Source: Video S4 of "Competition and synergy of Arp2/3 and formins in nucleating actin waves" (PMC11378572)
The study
The authors use RBL-2H3 rat mast cells, whose cortex shows actin waves, to ask how two classes of actin nucleator, formins and the Arp2/3 complex, behave in the same waves.

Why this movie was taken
It is part of a series comparing FMNL1 variants with Arp3. The cell co-expresses GFP-FMNL1 L1062D (CA-FMNL1, green), a formin whose mutation blocks auto-inhibition and makes it constitutively active, and mCherry-Arp3 (magenta), which marks the Arp2/3 complex. Imaging is live TIRF microscopy of the membrane facing the coverslip. Left: overview with a yellow dashed box. Right: the boxed region enlarged as GFP, mCherry (both inverted grey, darker means more signal) and merge. One frame per 3 s, played at 18x real time; the clock in the last frame supplied reads 87 s. Scale bars 10 µm.

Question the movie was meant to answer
How is active FMNL1 distributed at the membrane over time, and how does it compare in space and timing with Arp3?

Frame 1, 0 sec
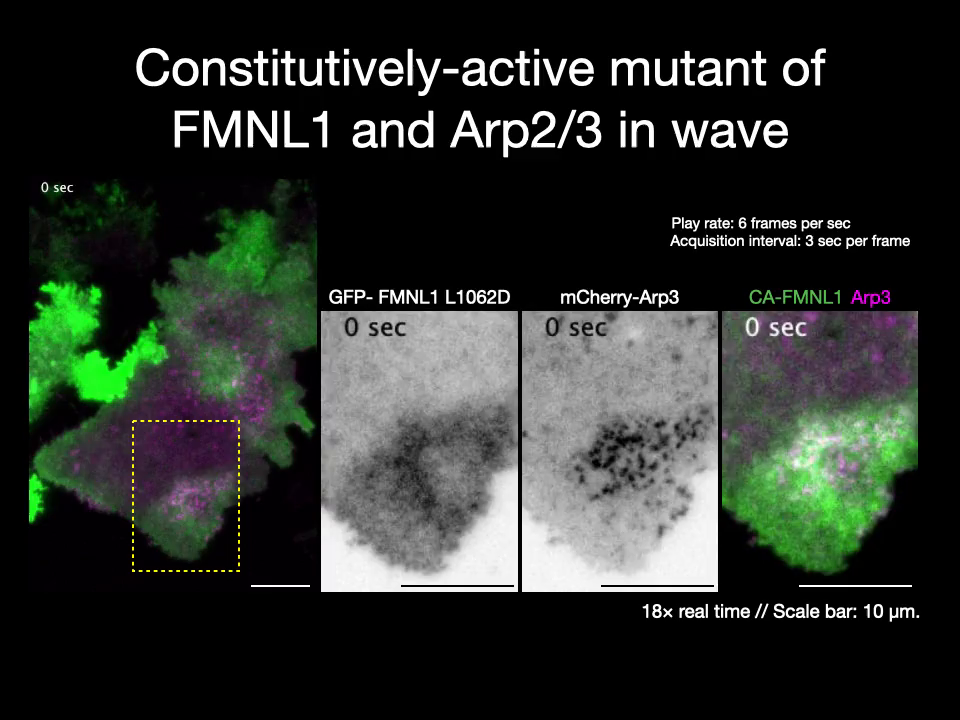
The cortex of this mast cell is an excitable sheet of membrane-bound regulators and actin, in which patches of assembly switch on, spread and shut off as waves. Two kinds of nucleator can build that actin: Arp2/3 adds branches to existing filaments, while formins such as FMNL1 start and elongate unbranched ones. FMNL1 normally folds into an auto-inhibited state, thought to be opened by Rho-family GTPases, notably Cdc42 in related work. L1062D prevents that lock, so the experiment asks whether a formin that is always active still follows the wave or simply coats the membrane, and whether it arrives with, before or after Arp3.

At the start, active FMNL1 is already unevenly recruited. It fills a broad zone in one corner of the cell, with a denser ridge inside it, while the neighbouring ventral cortex holds much less. Being active is therefore not enough to spread it evenly. Arp3 gathers in discrete puncta, probably sites of branched-actin assembly, in the inner part of this zone, with a few along one cell edge. The two overlap only partly: FMNL1 is more diffuse and reaches the corner margin, where Arp3 is sparse. This could be a wave caught mid-passage, but one frame cannot give its direction or the order of recruitment.

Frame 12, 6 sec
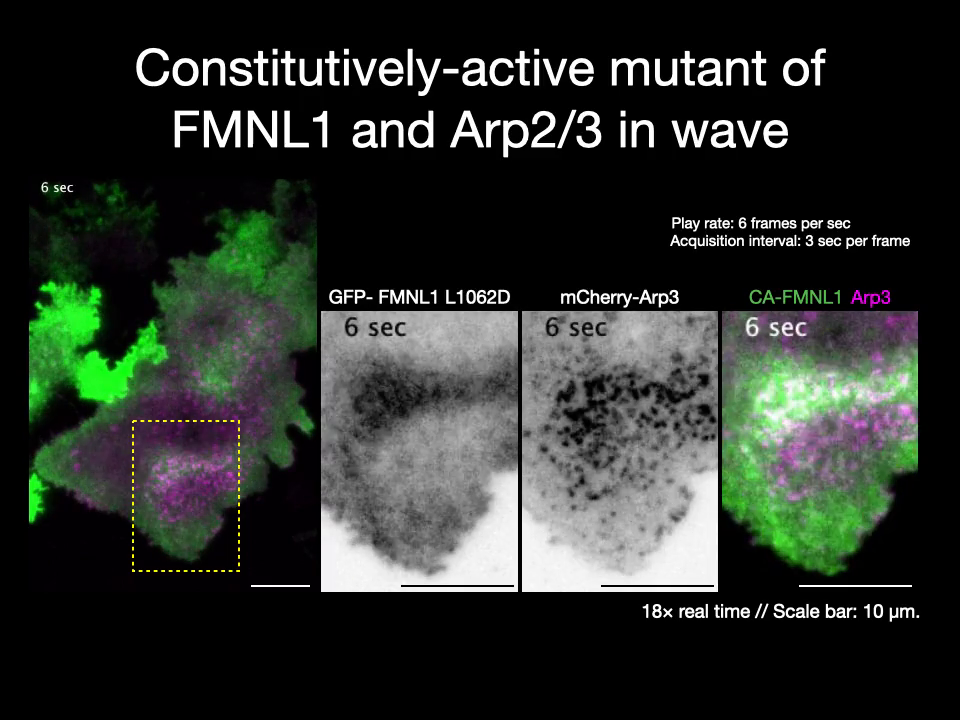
The cortex is carrying a travelling wave inward from the cell corner, which confirms the mid-passage reading. Active FMNL1 opens from a broad zone into a ring around a cleared patch by 3 s. By 6 s it is a dense band several micrometres nearer the cell centre, with depleted cortex behind it, so its front moves at somewhat under 1 µm/s. Most likely, fresh molecules bind ahead while those behind detach. An unlocked formin therefore still comes and goes within seconds, suggesting that a local membrane cue, perhaps active Cdc42, sets where it stays.

Arp3 follows the same wave with a different profile. Its puncta multiply and reach into the FMNL1 band, but many remain in the cortex FMNL1 has just left. Here FMNL1 leads slightly and clears first, while Arp3 lingers, probably on branched actin still present behind the front. FMNL1 also persists at the corner margin, where Arp3 is sparse, so neither simply follows the other.

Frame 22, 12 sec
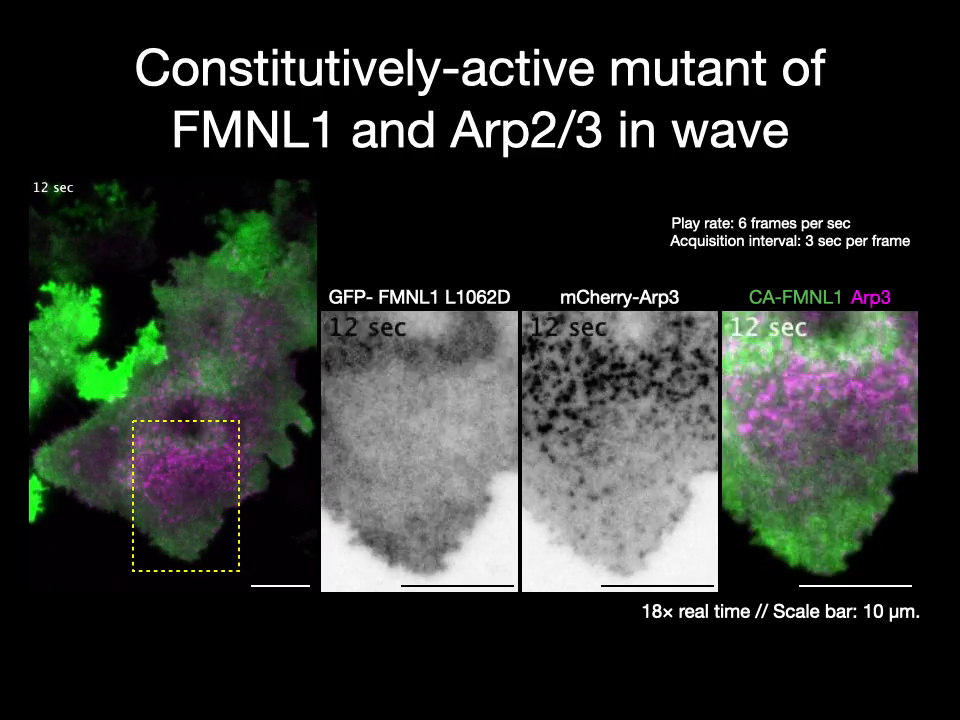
The wave keeps travelling toward the cell centre, and the two nucleators separate more clearly behind its front. The active FMNL1 band advances roughly 4 µm in 6 s, about 0.6-0.7 µm/s. By 12 s it bends around a patch low in both proteins, where the membrane may sit farther from the coverslip. The cortex behind it stays low, so the unlocked formin detaches on time again.

Arp3 enters with the band but stays longer. Its densest puncta, which largely overlapped the FMNL1 band at 6 s, now fill the cortex that band has just crossed, 2-3 µm behind the FMNL1 peak, yet at 9 s the leading edges of the two zones were within about 0.6 µm. At a given spot Arp3 therefore rises only about 1 s after FMNL1, less than the 3 s between frames, and the wide offset comes mainly from FMNL1 leaving first. Arp3 puncta also thin out toward the corner, so branched assembly probably shuts off too, only later. One possibility is that a shared cue such as active Cdc42 recruits FMNL1 and the WASP-family activators of Arp2/3 almost together, while branched filaments hold Arp2/3 in place longer. Formin-made filaments could help Arp2/3 start, but order alone does not show that.

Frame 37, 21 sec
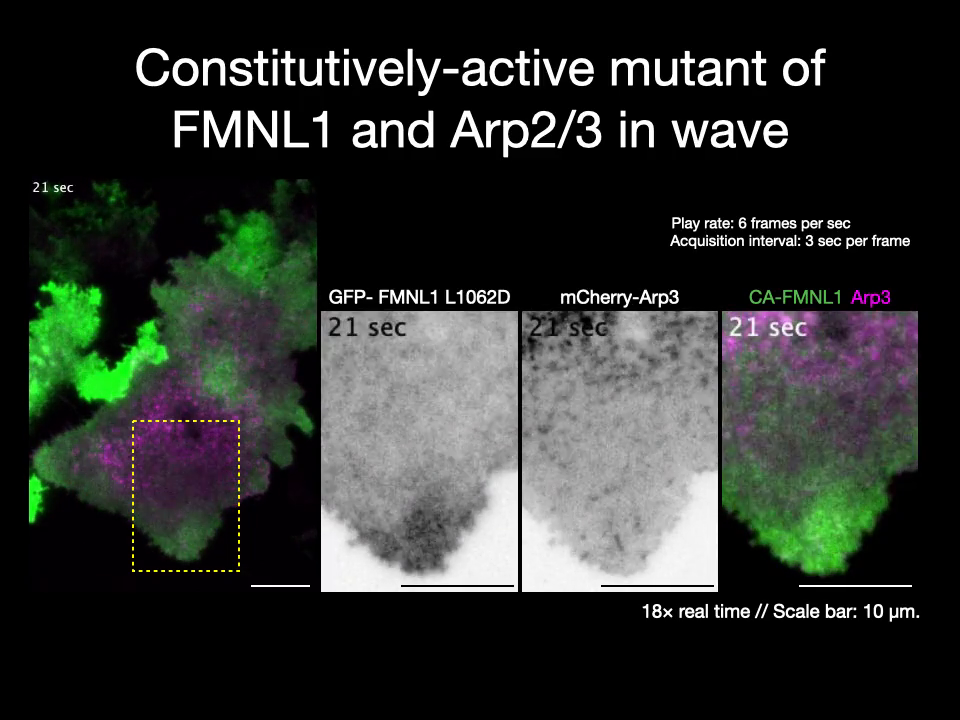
The cortex finishes one wave and begins another. The first FMNL1 band moves out of the enlarged region by about 18 s, and Arp3 follows: its puncta thin steadily from the corner side inward, leaving only weak clusters near the cell centre by 21 s. This supports the earlier inference that branched assembly also shuts off, several seconds after FMNL1 leaves.

Meanwhile, active FMNL1 builds up at the corner from 15 s and condenses into a dense patch by 21 s, while Arp3 there stays at a few scattered puncta. FMNL1 therefore accumulates first at the start of this event too, and does not need abundant Arp3 nearby. The corner had been FMNL1-rich at 0 s, so it has probably recovered from a refractory period within about 20 s, although the earlier marginal signal could be a standing pool that seeds the new event. If the order seen at the travelling front holds here, Arp3 should rise in the corner soon; whether this patch will travel is not yet visible.

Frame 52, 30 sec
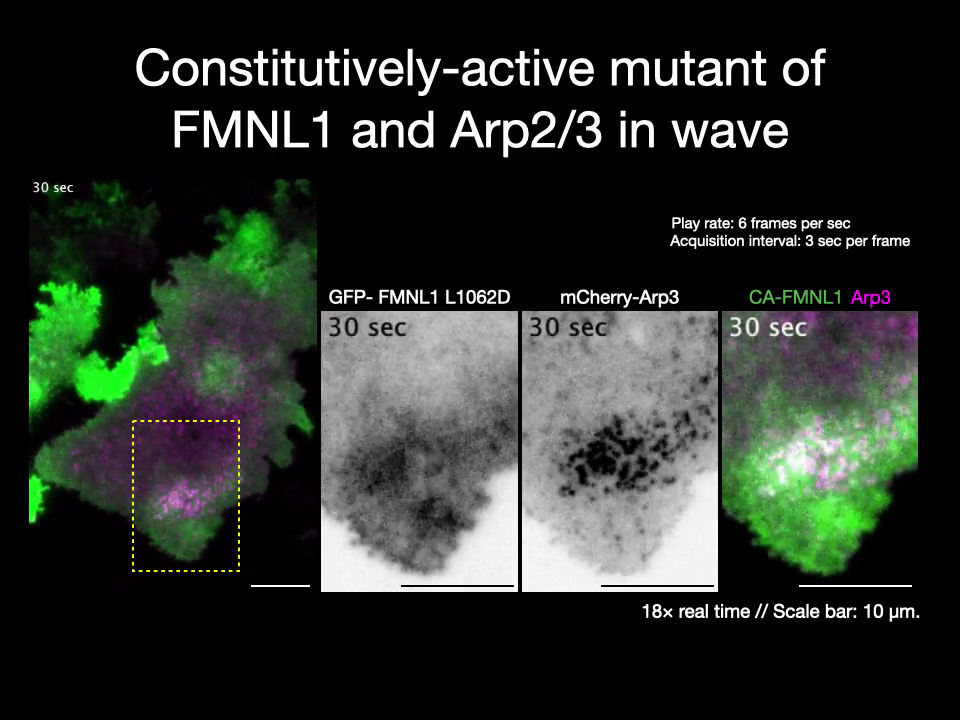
The corner patch becomes a second travelling wave, and Arp3 joins abruptly once the patch spreads inward. Active FMNL1 extends inward by 24 s and reaches both flanks by 30 s, at roughly the first wave's speed. Arp3 shows only a few puncta near the patch's inner edge at 24 s, forms a dense cluster by 27 s, then spreads sideways along the FMNL1 band. Where the cluster forms, FMNL1 also rises steeply between 24 and 27 s, so its local lead is only about 1 s, as in the first wave; the longer wait, about 6 s, is between the dense corner patch at 21 s and the Arp3 cluster a few micrometres farther in.

Contrary to my 21 s expectation, Arp3 does not rise much in the corner itself, though FMNL1 was dense there first. Abundant active formin is therefore not sufficient to recruit Arp2/3 at high density. The corner may lack WASP-family activators or suitable filaments, which would let Arp2/3 switch on only where the wave enters competent cortex.

FMNL1 begins to thin within part of the Arp3-rich zone, while the corner keeps a dense FMNL1 pool. That thinning could reflect inhibitory feedback or simply the wave moving on.

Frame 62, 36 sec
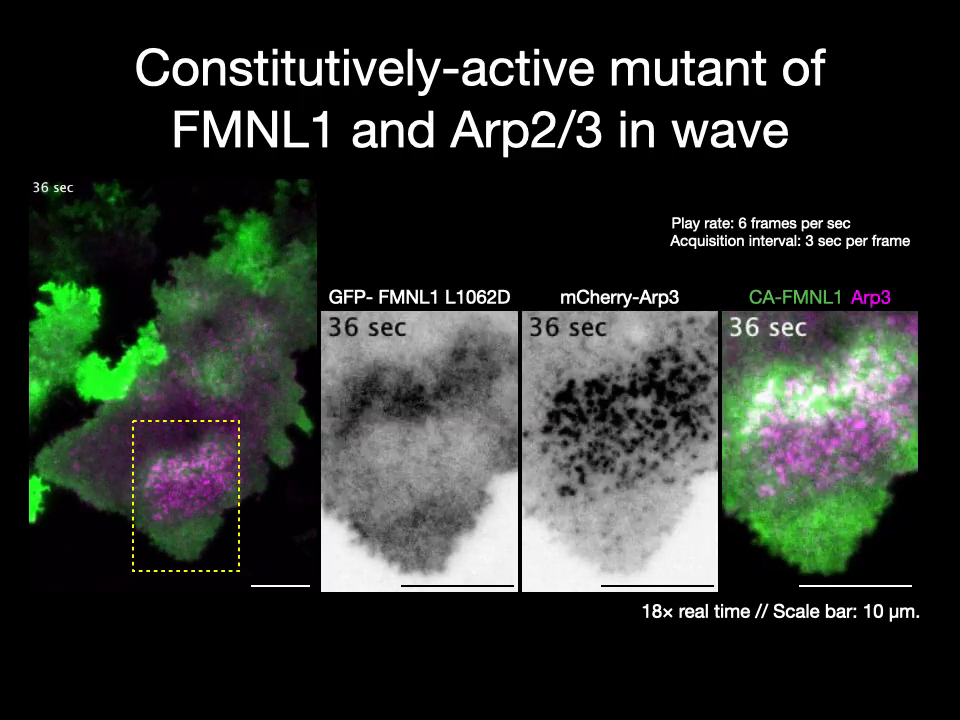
The second wave repeats the first: FMNL1 opens into a ring around a cleared patch by 33 s, then becomes an inward band by 36 s, matching 3 and 6 s. The cortex is therefore cycling with a period near 30 s, and constitutive activity does not stop FMNL1 from leaving the membrane on schedule.

Arp3 puncta advance almost to the FMNL1 front while many persist behind it, so their zone, 7-8 µm deep, is about one and a half times as wide as the FMNL1 band. The offset lies less in arrival than in departure: FMNL1 occupies a given spot for about 7 s, Arp3 for 11-12 s, so branched assembly outlasts the formin by about 5 s. The rearmost puncta are becoming smaller and sparser, suggesting that shutdown has begun there.

FMNL1 clears first within the Arp3-rich cortex, while the Arp3-poor corner keeps its pool. Delayed inhibition linked to branched actin, perhaps by loss of active Cdc42, would give this pattern, but so would simple ageing of each patch. In these mast cells, N-WASP and actin waves persist when CK-666 suppresses Arp2/3 (PMC10985548), so branching is unlikely to be the only off switch. Since the two proteins still overlap at the front, Arp3 does not exclude FMNL1 immediately.

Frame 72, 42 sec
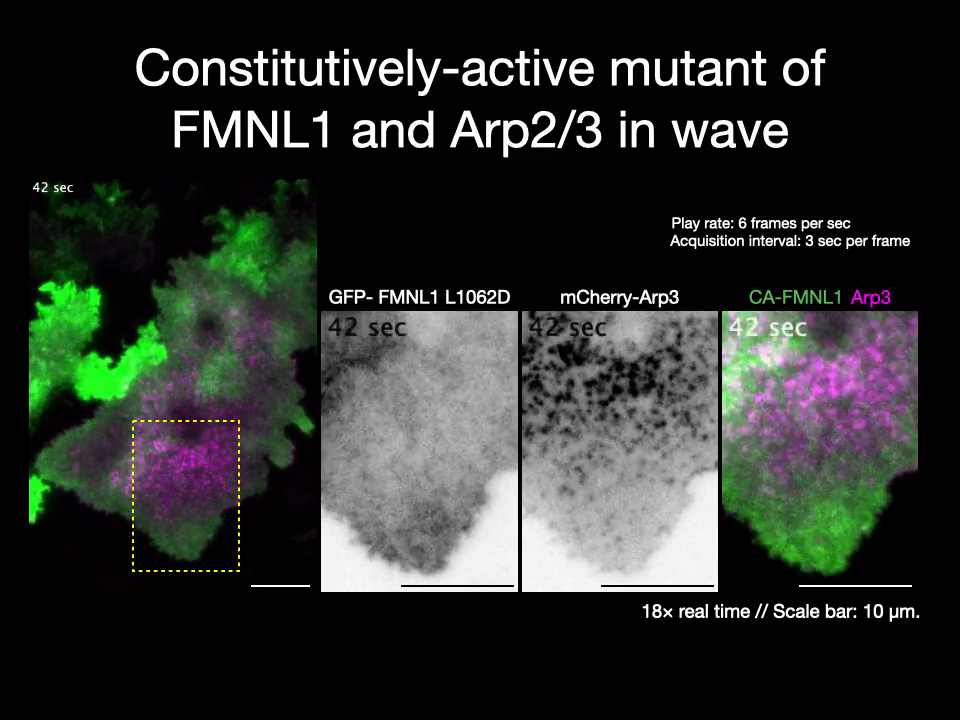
The second wave leaves the corner region in the order of the first: FMNL1 detaches, then Arp2/3 assembly fades from the rear. At 39 s active FMNL1 forms an arc along the inner front and down one flank. By 42 s it remains dense only at the far inner flank, because the wave is bending around the same patch low in both proteins, probably a fixed obstacle or poorly attached membrane.

Arp3 was already dense beneath much of the FMNL1 arc at 39 s and simply stays after the arc moves on, while new puncta appear with FMNL1 at the far inner flank. Elsewhere it stays dense with little FMNL1 above background, so Arp2/3 sites persist for seconds without abundant formin. Puncta nearest the corner, where FMNL1 had cleared by 33-36 s, are shrinking and thinning, and locally Arp3 falls to half about 5 s after FMNL1 does.

The corner keeps its FMNL1 pool with few Arp3 puncta. If the 30 s cycle holds, that pool should condense into a new patch at about 45-51 s.

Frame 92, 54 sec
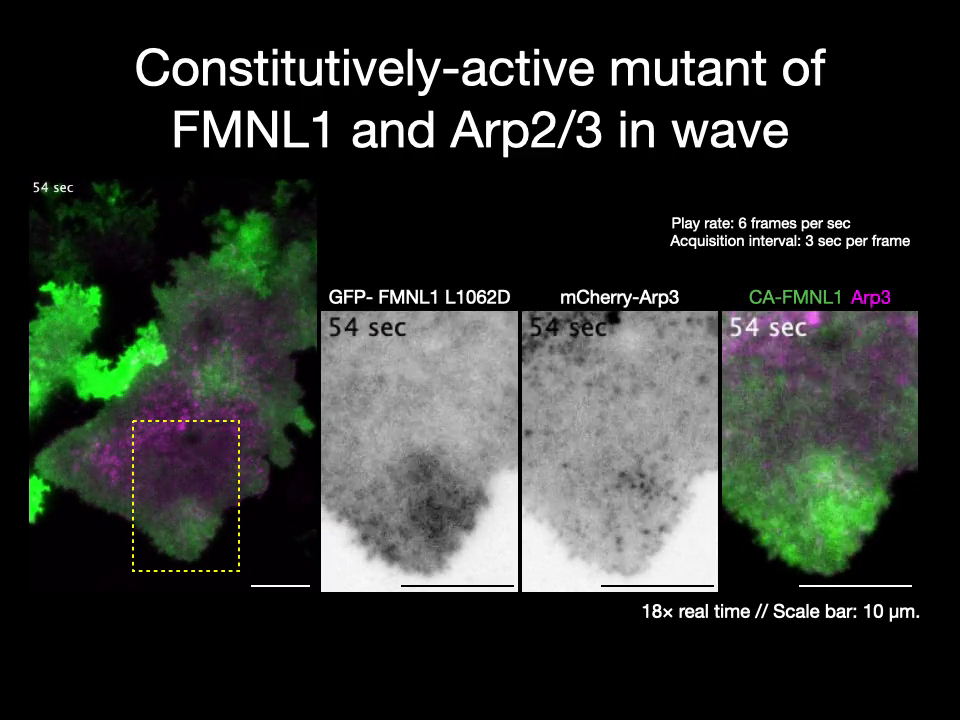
The cortex ends its second wave and starts a third, as the 30 s cycle predicted. Active FMNL1 begins to condense along one side of the corner at 45 s, forms a dense patch by 51 s and spreads inward by 54 s, closely matching 21 and 24 s. Since this buildup begins while FMNL1 is still dense at the far inner flank, recovery is probably set locally rather than by a cell-wide oscillation.

Arp2/3 assembly from the second wave fades progressively from the corner side inward. Most of the intervening cortex is low in both proteins by 54 s, as expected of a recovery phase.

Arp3 again stays sparse while the corner patch forms: only a few puncta appear there at 48-51 s, then a small cluster appears by 54 s inside the FMNL1 patch, 1-2 µm behind its inner front, as the patch starts to spread. This repeats the second wave's start, in which FMNL1 built up for several seconds in the corner and Arp3 rose only where the patch moved inward. It fits a requirement for competent cortex or a threshold for branching, though not a causal role for FMNL1.

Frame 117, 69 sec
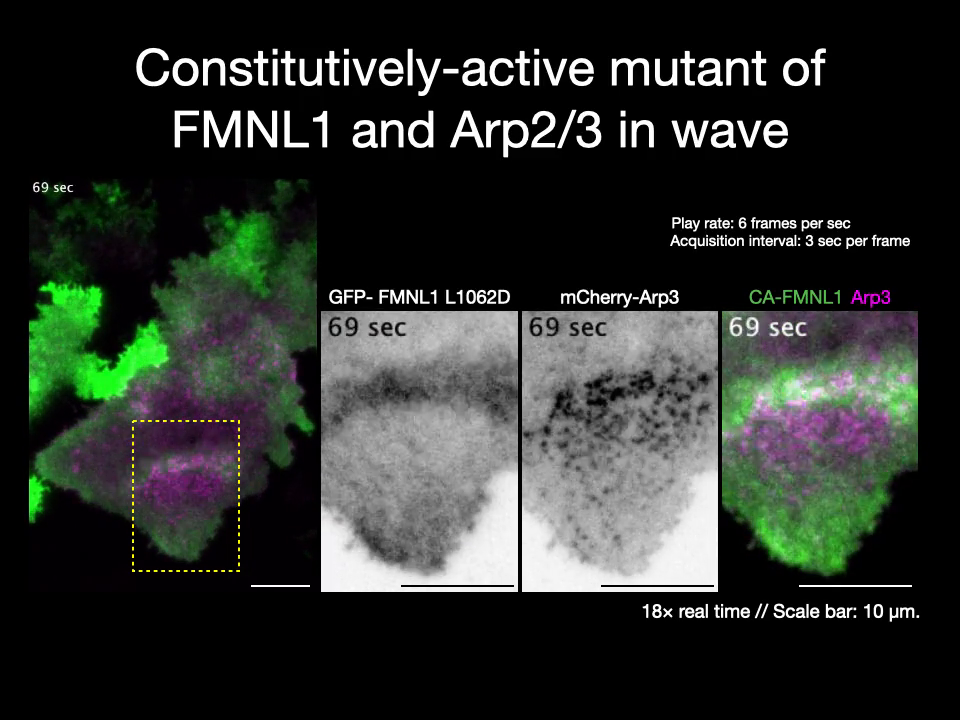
The cortex carries its third wave through the same sequence. Active FMNL1 opens into a ring by 63 s and becomes an inward band by 66 s, matching 3/6 s and 33/36 s. The corner fired about 30 s after its previous event, but the band moves at roughly 0.5 µm/s, slightly slower than the first wave, so the inner cortex fires 32-34 s after its last turn.

Arp3 switches on sharply: the small cluster becomes dense by 57 s and spreads along the FMNL1 band by 60-63 s. FMNL1 starts to thin at 60 s near where Arp3 first clustered at 54 s, rather than where Arp3 is by then densest. A delay of about 6 s fits slow negative feedback better than direct displacement, though simple ageing of the FMNL1 patch would look alike.

By 69 s the densest Arp3 lies within the FMNL1 band, a micrometre or so behind its leading edge, while smaller puncta persist several micrometres behind. FMNL1 remains along the corner margin, where Arp3 is sparse; another cycle should make it condense around 75-81 s.

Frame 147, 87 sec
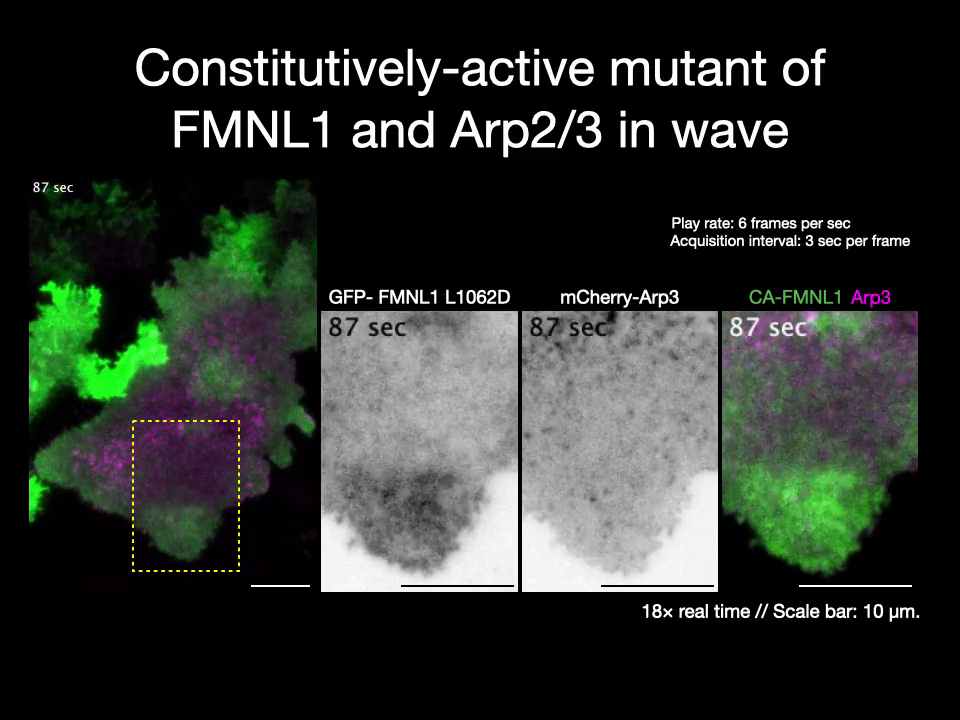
The cortex finishes its third wave and begins a fourth. Active FMNL1 clears most of the enlarged region by 78 s, lingering longest at the inner flank, while Arp3 puncta remain dense there. Arp3 then fades from the corner side inward, leaving weak scattered puncta by 87 s, although clusters persist toward both flanks of the cell. This again supports branched assembly outlasting formin occupancy by several seconds.

FMNL1 spreads within the corner from about 81 s and forms a dense patch by 87 s, with only a few weak Arp3 puncta. The patch comes later than the 75-81 s I expected: where it spreads inward, FMNL1 rises about 33 s after the previous event rather than 30 s, perhaps because recovery was slower.

Across the movie, unlocked FMNL1 still cycles on and off, arriving at most spots about 1 s before Arp3 and leaving about 5 s before it. Wild-type FMNL1 in another cell of this study keeps the same order, with the larger gap again at departure. Auto-inhibition is therefore probably not what times its release, and local membrane cues may be. Whether FMNL1 drives Arp2/3 recruitment would need perturbation.

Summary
The cortex of this mast cell is an excitable sheet on which active FMNL1 and Arp2/3 assemble, spread as a wave and detach, leaving a recovery phase. Active FMNL1 fills a cell corner, opens into a ring around a cleared patch, and travels inward as a band at roughly 0.5-0.7 µm/s. Arp3 appears as discrete puncta within and behind it.

The first wave is under way at 0 s, and by 12 s most of the dense Arp3 lies behind the FMNL1 band. FMNL1 rebuilds at the corner by 21 s, and the second wave forms its inward band by 36 s. A third patch is dense by 51 s, gains a small Arp3 cluster at 54 s and becomes a band by 66 s. A fourth patch is present at 87 s with little Arp3, and clusters of Arp3 appear within it at 90 s, the last time point. The first cycle lasts about 30 s, the next 32-34 s. Local Rho-GTPase activity, perhaps Cdc42, probably sets this rhythm, but neither it nor actin is labelled here.

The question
The movie answers the descriptive question clearly for this cell. Active FMNL1 is not uniform: it forms repeated travelling bands plus a corner pool. At a given spot it arrives only about 1 s before Arp3, less than the 3 s between frames, stays about 7 s, and leaves about 5 s before Arp3, which stays about 11 s. The 36 s frame shows overlap at the front with Arp3 alone behind, 12 s shows the same persistence as a 2-3 µm offset, and 54 and 87 s show FMNL1 patches with few Arp3 puncta.

It answers the mechanism only partly. Cycling on and off does not seem to require an intact auto-inhibitory lock, although endogenous FMNL1 may contribute. Wild-type FMNL1 in another movie of this study also arrives slightly before Arp3 (about 1.3 s) and leaves well before it (about 6-7 s), so the mutation does not change the order; different cells and 3-4 s sampling leave open whether it changes the timing. The 1 s lead agrees in sign across all three waves but is interpolated between frames, and could shift if the two channels were not exposed together.

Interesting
1. The corner repeatedly accumulates FMNL1 with few Arp3 puncta, and waves start there (21, 54, 87 s). It may be a pacemaker where Arp2/3 activators are scarce. Confidence is high for the pattern, low for the cause. Imaging a Cdc42 sensor, N-WASP and a membrane marker, then locally inhibiting Cdc42, would test this.

2. FMNL1 clears from cortex where Arp3 has risen, several seconds later (36 s), but persists in the Arp3-poor corner. Branched actin may feed back to remove the formin or its membrane cue, but it is unlikely to be the only off switch: with CK-666, N-WASP and actin waves persist in these cells (PMC10985548), and in another movie of this study Arp3 puncta fade while Cdc42-sensor waves continue with larger swings. Confidence is moderate for the order and low for causality, since ageing of the patch would look similar. Measuring FMNL1 residence before and after acute CK-666 would show whether feedback matters.

3. Arp3 forms separate puncta while FMNL1 is comparatively diffuse (12, 36 s). Branching may need discrete membrane sites, possibly carrying F-BAR proteins and N-WASP; Arp3 puncta in mast-cell waves do follow N-WASP puncta by about 3 s, and FMNL1 peaks about 1 s after the F-BAR protein FBP17 (PMC10985548). Confidence is high for the texture, low for site identity here. Faster TIRF with FBP17, N-WASP and clathrin markers would test this.

